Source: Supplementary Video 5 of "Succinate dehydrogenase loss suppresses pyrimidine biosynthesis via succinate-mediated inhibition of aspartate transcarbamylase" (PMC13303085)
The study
The authors use a fluorescent aspartate biosensor and live-cell imaging to follow aspartate levels and proliferation together in cultured human cancer cells under several treatments that limit aspartate supply.

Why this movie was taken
It shows one of these treatments. Clonal 143B osteosarcoma cells, in DMEM with 1 mM pyruvate, are treated with 5 µM Atpenin A5, an inhibitor of succinate dehydrogenase (SDH), a TCA cycle enzyme. Green is jAspSnFR3, a GFP-based sensor that is brighter when cytosolic aspartate is higher. Red is nuclear-localised mRuby2 (NucRFP), used to count nuclei and as the reference for the green signal (the paper measures the GFP:RFP ratio per well). Single panel, green and red overlaid, Incucyte imaging about every 3 h; printed clock from 0d 0h 0m to 3d 6h 0m. Clock zero is probably the pre-treatment scan or the time of drug addition; this is not stated for the movie. Field 0.88 x 0.65 mm, scale bar 200 µm.

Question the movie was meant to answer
How, if at all, do the aspartate signal and the number of cells change over time with the SDH inhibitor?

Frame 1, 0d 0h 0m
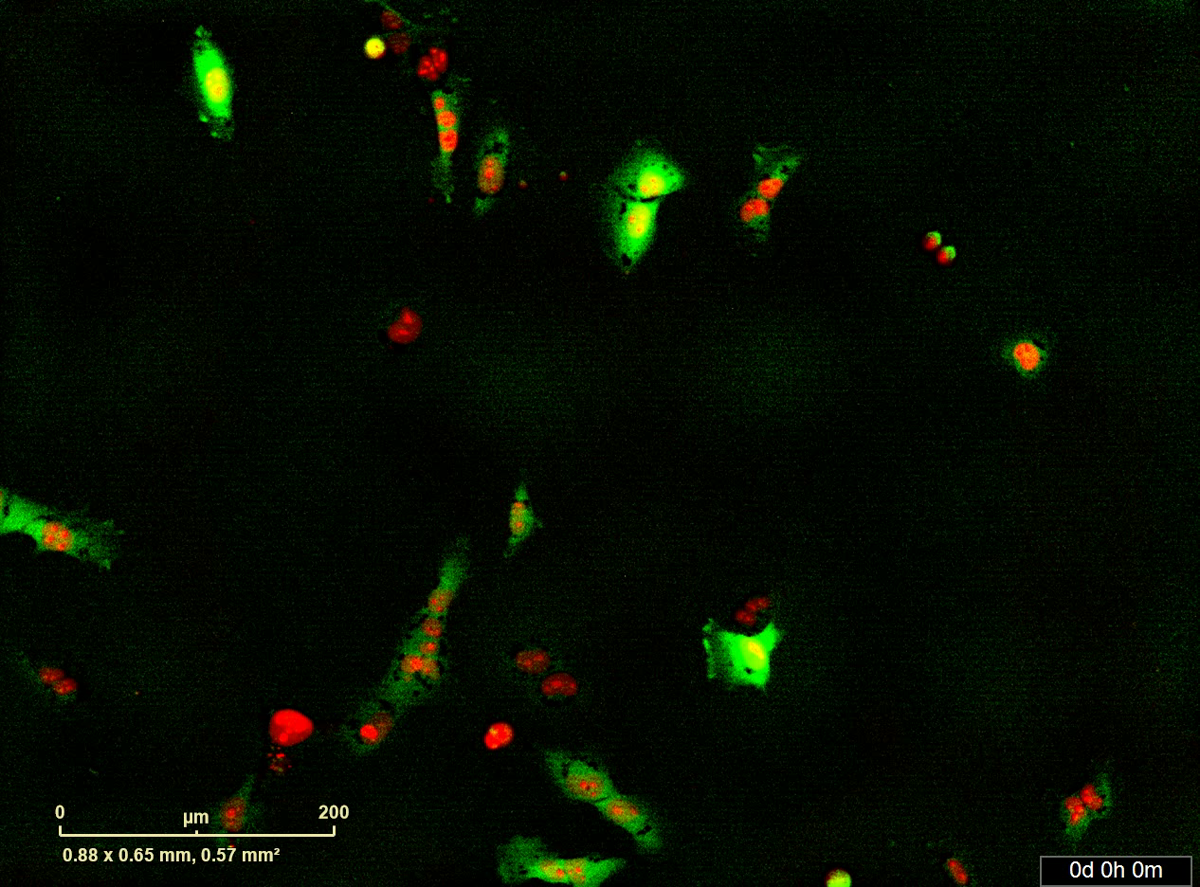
These are human 143B osteosarcoma cells, which must make most of their own aspartate because they import it poorly and standard DMEM contains none. Mitochondria normally oxidise glutamine carbon through the TCA cycle, with SDH converting succinate to fumarate and passing the electrons to ubiquinone. The resulting oxaloacetate is transaminated to aspartate, which feeds protein, purine and pyrimidine synthesis. Atpenin A5 blocks SDH at its ubiquinone site, so aspartate should fall unless cells use bypasses such as pyruvate carboxylation or reductive glutamine metabolism. In earlier work on 143B cells, 1 mM pyruvate only modestly improved growth in 5 µM Atpenin A5, whereas added aspartate helped much more (PMC10027318). The experiment asks whether the pool falls, whether it recovers and whether proliferation follows.

At clock zero the culture is sparse, with about 40 nuclei and ample room to grow. Most cells are attached and spread or spindle-shaped, and several sit in touching pairs, probably recent sisters. jAspSnFR3 fills their cell bodies, but its brightness varies widely: a few cells are intense, many are dim, and some nuclei have almost no visible sensor around them. In a clonal line this probably reflects sensor expression as well as aspartate, which is why the ratio to NucRFP matters. A few small, compact, rounded bodies could be mitotic, dying or loosely attached cells. This frame is a baseline and shows no drug effect by itself.

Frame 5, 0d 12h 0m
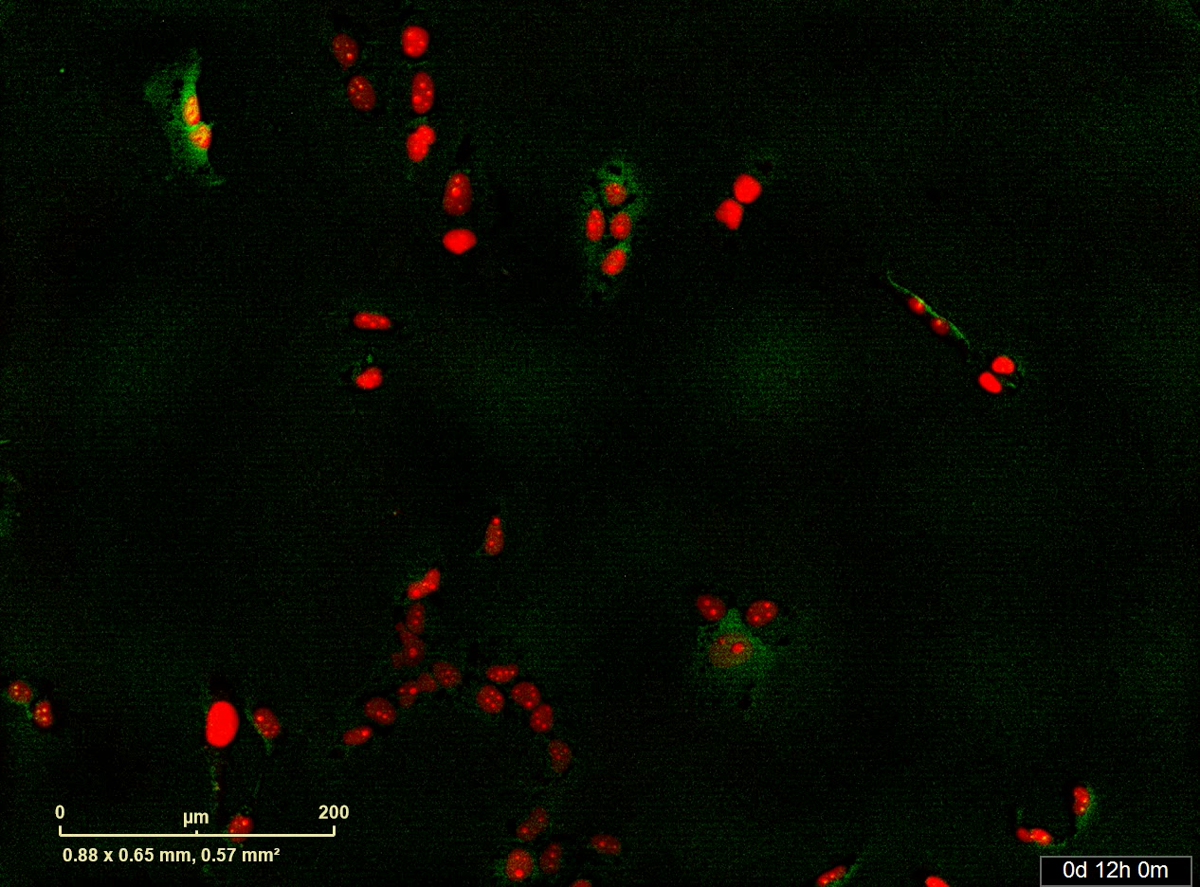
Cytosolic aspartate appears to collapse within hours while the cells keep dividing. The jAspSnFR3 signal is already lower at 3 h and has left most cell bodies near background by 6 to 9 h; relative to NucRFP, sensor signal across the field falls by about three quarters in 12 h. NucRFP stays strong, so cell loss or defocus is unlikely. Division alone cannot explain it: the bright, broad cell beside two dim nuclei fades without dividing. This fits SDH block cutting aspartate synthesis while biosynthesis keeps draining the pool. The originally brightest cells retain a faint signal, perhaps because they express more sensor.

The bright touching pair becomes four nuclei by 6 h, and other cells round up and leave paired daughters. Nuclei rise from about 40 to about 50. Probably these cells were already committed to division, with enough nucleotides and protein to finish. The rounded dividing cell that briefly looked brighter was thicker, not necessarily richer in aspartate. The compact pair seen earlier has respread, so it was alive.

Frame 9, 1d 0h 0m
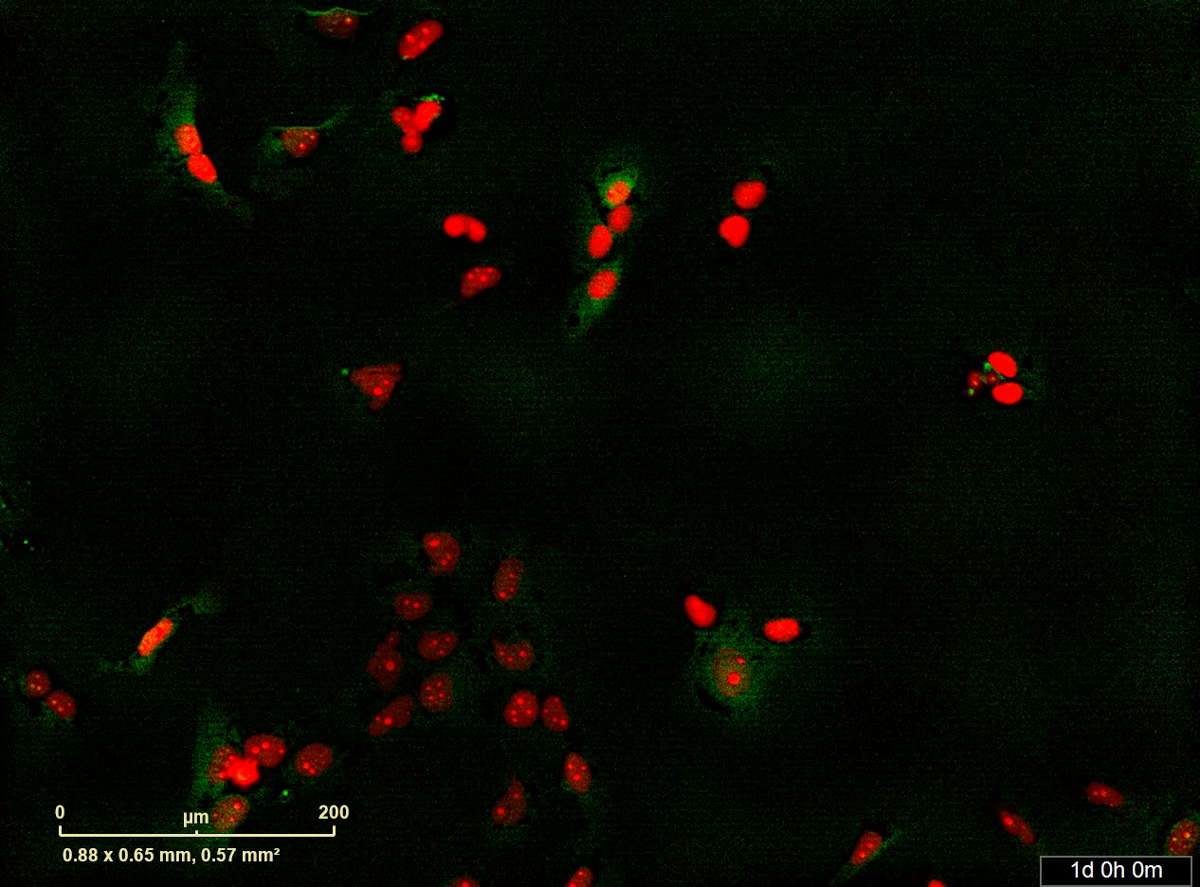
Proliferation has largely stalled, one division-lag after aspartate fell. I count about 50 nuclei at both ends, and no clear round-up-and-split appears, though 3 h sampling can miss a mitosis. The cells remain active: the curved colony spreads apart and its nuclei look larger, and a neighbour crawls in from the edge. Growing or flattening without dividing would fit cells held before mitosis, probably short of aspartate-derived nucleotides, but this movie has no cell-cycle marker.

jAspSnFR3 stays low in most cells. The bright pair keeps fading, while parts of the four-cell group and a cell at the lower left brighten slightly. That is too patchy to call recovery, especially as NucRFP also rises in several nuclei, perhaps accumulating without dilution by division.

A few cells probably die. The thin spindle doublet collapses by 15 h beside another pair and leaves small fragments, and one large, intense nucleus becomes lobed and ragged. Their compact sensor spots do not mean high aspartate.

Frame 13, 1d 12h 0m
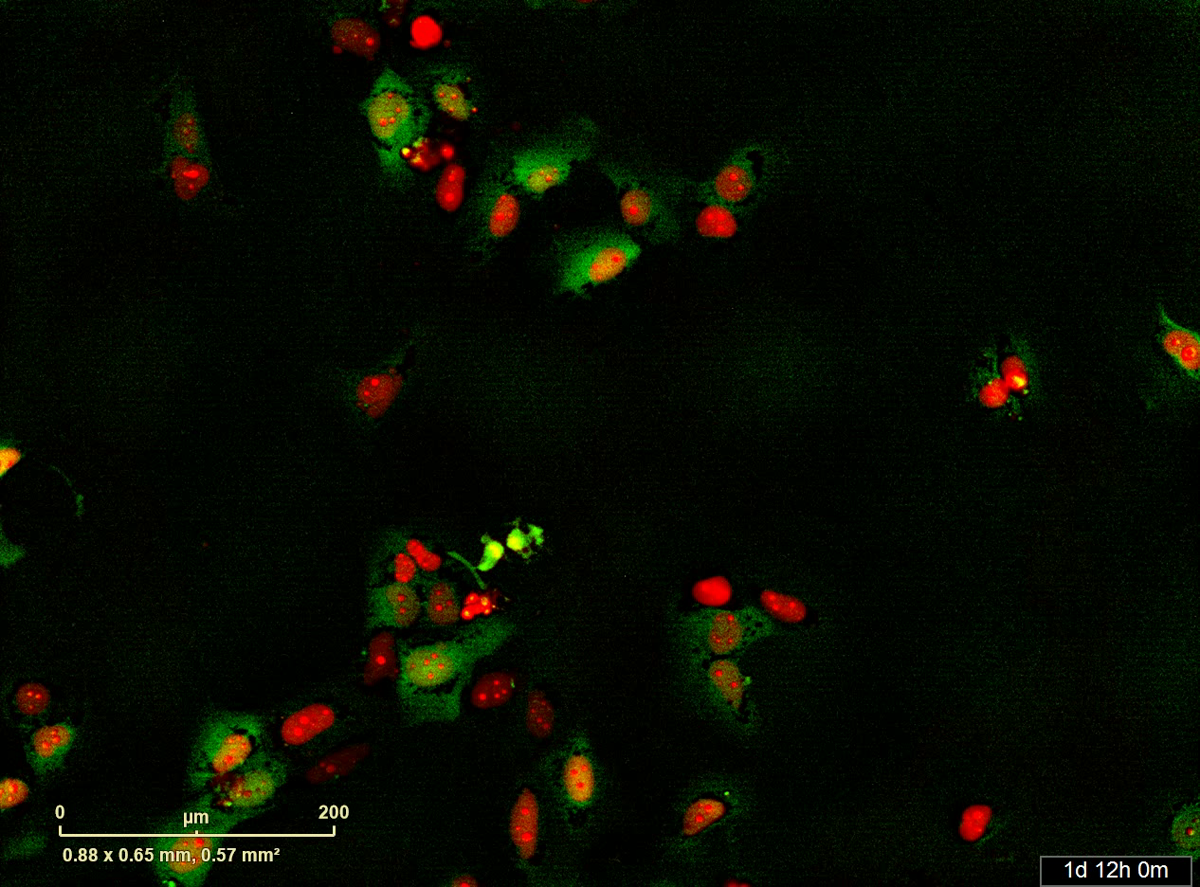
Cytosolic aspartate now appears to recover in Atpenin A5, though unevenly. jAspSnFR3 rises gradually from about 3 to 6 h into this interval in the separating four-cell group, the migrating spindle cell near the top and several lower-colony cells; relative to NucRFP it more than doubles across the field by 1d 12h. NucRFP brightness stays flat while nuclei enlarge, so sensor accumulating without division is an unlikely sole cause. The patchy brightening I hesitated over was probably its start. Cells may be making aspartate through pyruvate carboxylation or reductive glutamine metabolism, while stalled growth consumes less; weakening of the inhibitor is also possible. This movie reports neither SDH activity nor flux, so it cannot separate these. Several compact, NucRFP-bright cells still show little sensor.

Net cell number stays near 50, but arrest is incomplete. The broad cell beneath two compact nuclei divides between 3 and 6 h. At the end, a sensor-bright colony cell that had rounded up becomes two small, blebbing bodies, most consistent with late division although failed division is possible, and two small, sensor-poor nuclei now lie where the colony's top nucleus was, probably also daughters. Deaths offset these gains: nuclei fragment near the top, and an intact, sensor-positive colony cell collapses into bright beads by 12 h.

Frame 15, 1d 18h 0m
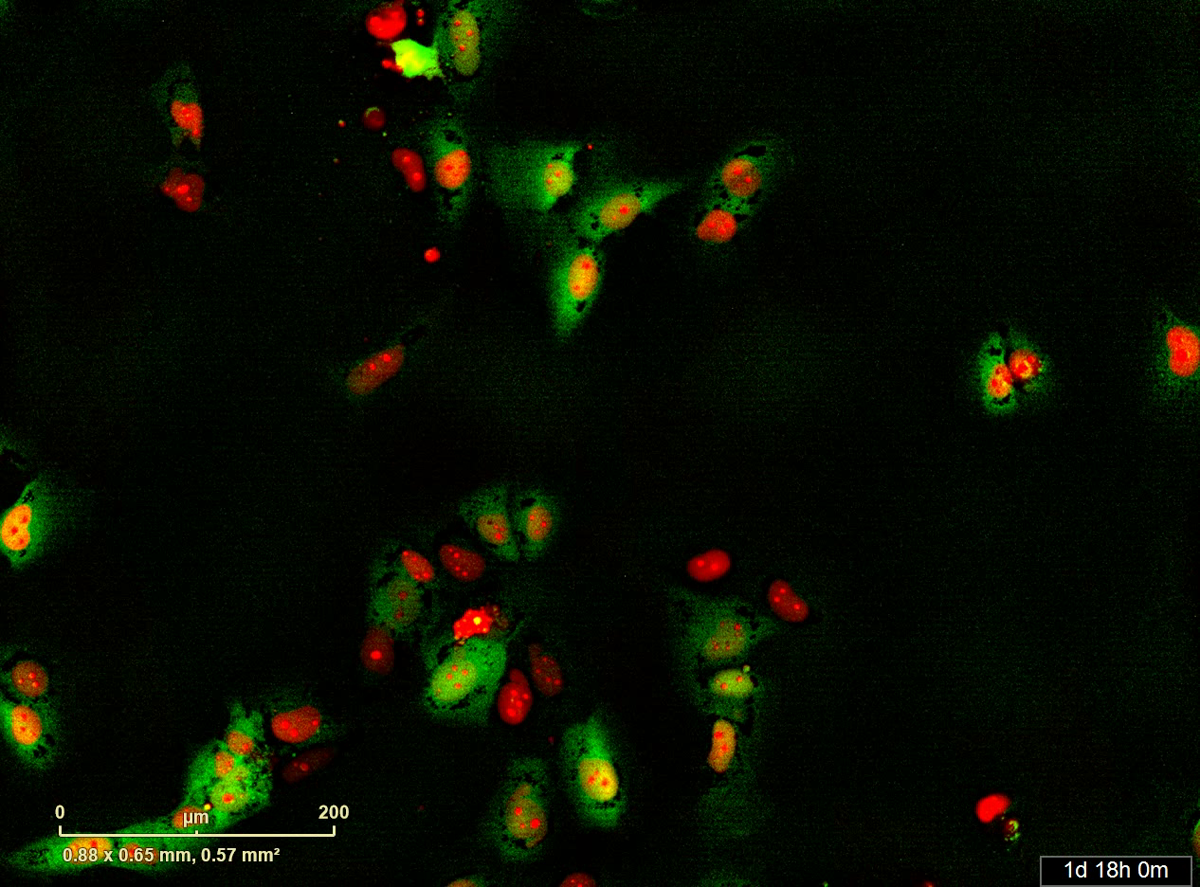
The aspartate recovery broadens, and cell division is resuming alongside it. jAspSnFR3 rises through 15 and 18 h in the separated four-cell group, the large lower-colony cell and its elongated neighbour below, while their NucRFP changes little. The compact pair on the far right respreads, and sensor now fills both cell bodies, so these cells were alive. Several NucRFP-bright cells still show almost no sensor; low expression could explain this as well as low aspartate.

The two blebbing bodies in the colony respread into adjacent daughters with smooth nuclei, so that cell divided successfully. Another cell beside the lower-left colony rounds up brightly at 15 h and is replaced by extra small nuclei by 18 h, probably another division. Recovered aspartate may be letting cells finish nucleotide synthesis, but timing alone does not prove it. Nuclei still number about 50, with the beaded remains of a dead cell persisting in the colony. The newly contracted, sensor-bright cell at the top could be dividing or dying.

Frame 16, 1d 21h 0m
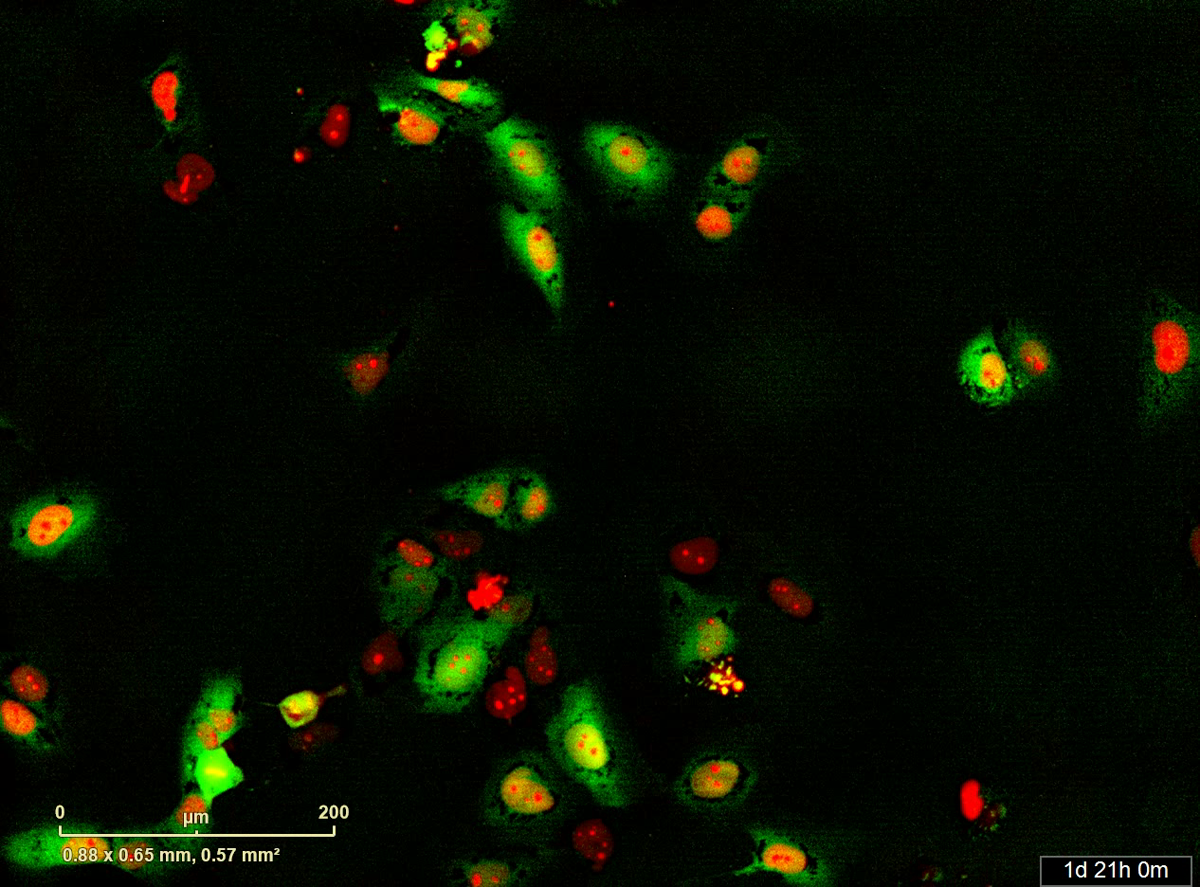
The aspartate signal stays raised in the surviving cells while division and death run side by side, so the population gains little. Cells of the separating four-cell group keep a strong jAspSnFR3 signal without a matching rise in NucRFP, and they stay spread and motile. That favours a sustained aspartate pool in Atpenin A5, from renewed supply, lower use or both, although the nearly sensor-free cells still show no clear recovery.

In the lower-left colony, a cell rounds up with its NucRFP drawn into a bar, probably a metaphase plate. Its high sensor signal probably reflects rounding.

In the right-hand group, the lower daughter of the broad cell that divided at 1d 6h, already compact and sensor-bright at 1d 18h, breaks into a cluster of small NucRFP- and sensor-positive beads, most consistent with apoptosis. Its sister stays spread and intact, so sisters can meet different fates within 15 h. The contracted cell at the top, left open last time, also appears to fragment, so death is likelier than division. The beaded colony remains clump further, and a shrunken cell with thin processes beside the dividing one remains ambiguous. Nuclei still number about 50.

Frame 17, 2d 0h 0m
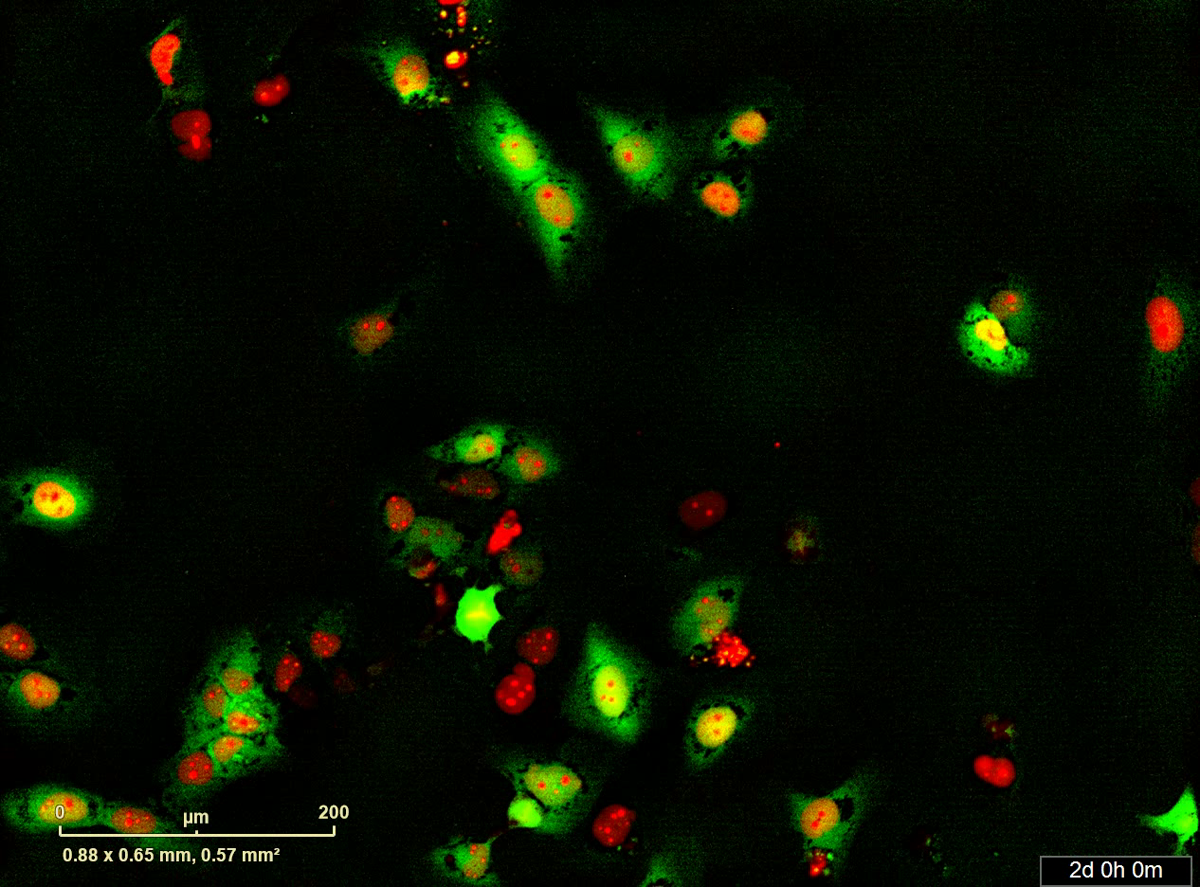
Cells with restored aspartate signal are now completing and entering mitosis in Atpenin A5. In the lower-left colony, the metaphase cell is gone and two smooth nuclei lie in its place, so it probably divided. The large lower-colony cell, whose jAspSnFR3 had climbed for many hours, rounds up with its NucRFP drawn into a central bar, probably a metaphase plate. That fits recovered aspartate letting it finish growth and DNA synthesis, though its present sensor intensity mostly reflects rounding. The ambiguous shrunken cell with thin processes has vanished, and two nuclei occupy its place; it may have been mitotic rather than dying, though one could be a neighbour that moved in.

The contracted cell at the top scatters into beads, confirming death, and the apoptotic cluster below the right-hand group persists with less sensor. A formerly smooth nucleus nearby loses its outline, so that cell is either dying or entering mitosis. Visible nuclei remain near 50, although the field shifts slightly. Several sensor-poor cells still show no recovery.

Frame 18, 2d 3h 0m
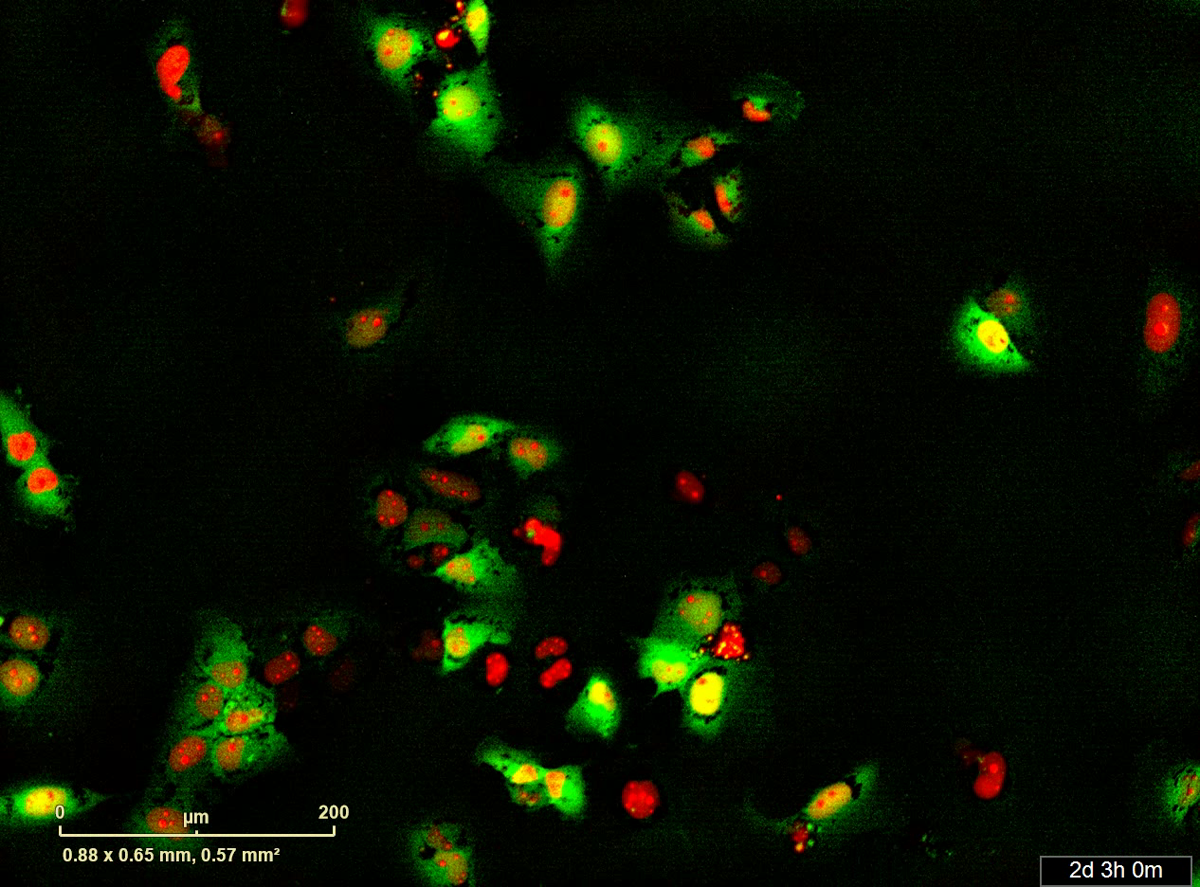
The culture has moved into a burst of division, the clearest sign so far that proliferation is recovering in the presence of the inhibitor. The field's sensor-to-NucRFP signal is back near its starting value. The lower-colony metaphase cell has become two spread, jAspSnFR3-bright cells with smooth nuclei. The large sensor-rich cell to its right is replaced by two smaller cells lying apart, the compact pair at upper right by four small nuclei, and the bright cell at the left edge by two, all probably divisions. Nuclei now number about 60. Such near-simultaneous divisions would fit cells released from a shared delay as aspartate recovered, although chance clustering is possible.

The nucleus that lost its outline, which I left as dying or mitotic, resolves into two small, smooth nuclei, so it probably divided, and a lobed, sensor-poor nucleus below the colony also becomes two. Their sensor signal was very weak, so a dim cell is not necessarily too short of aspartate to divide; low sensor expression is likelier there. Daughters retain strong signal, but being small and thick they may exaggerate it. The ragged colony nucleus and the apoptotic cluster persist.

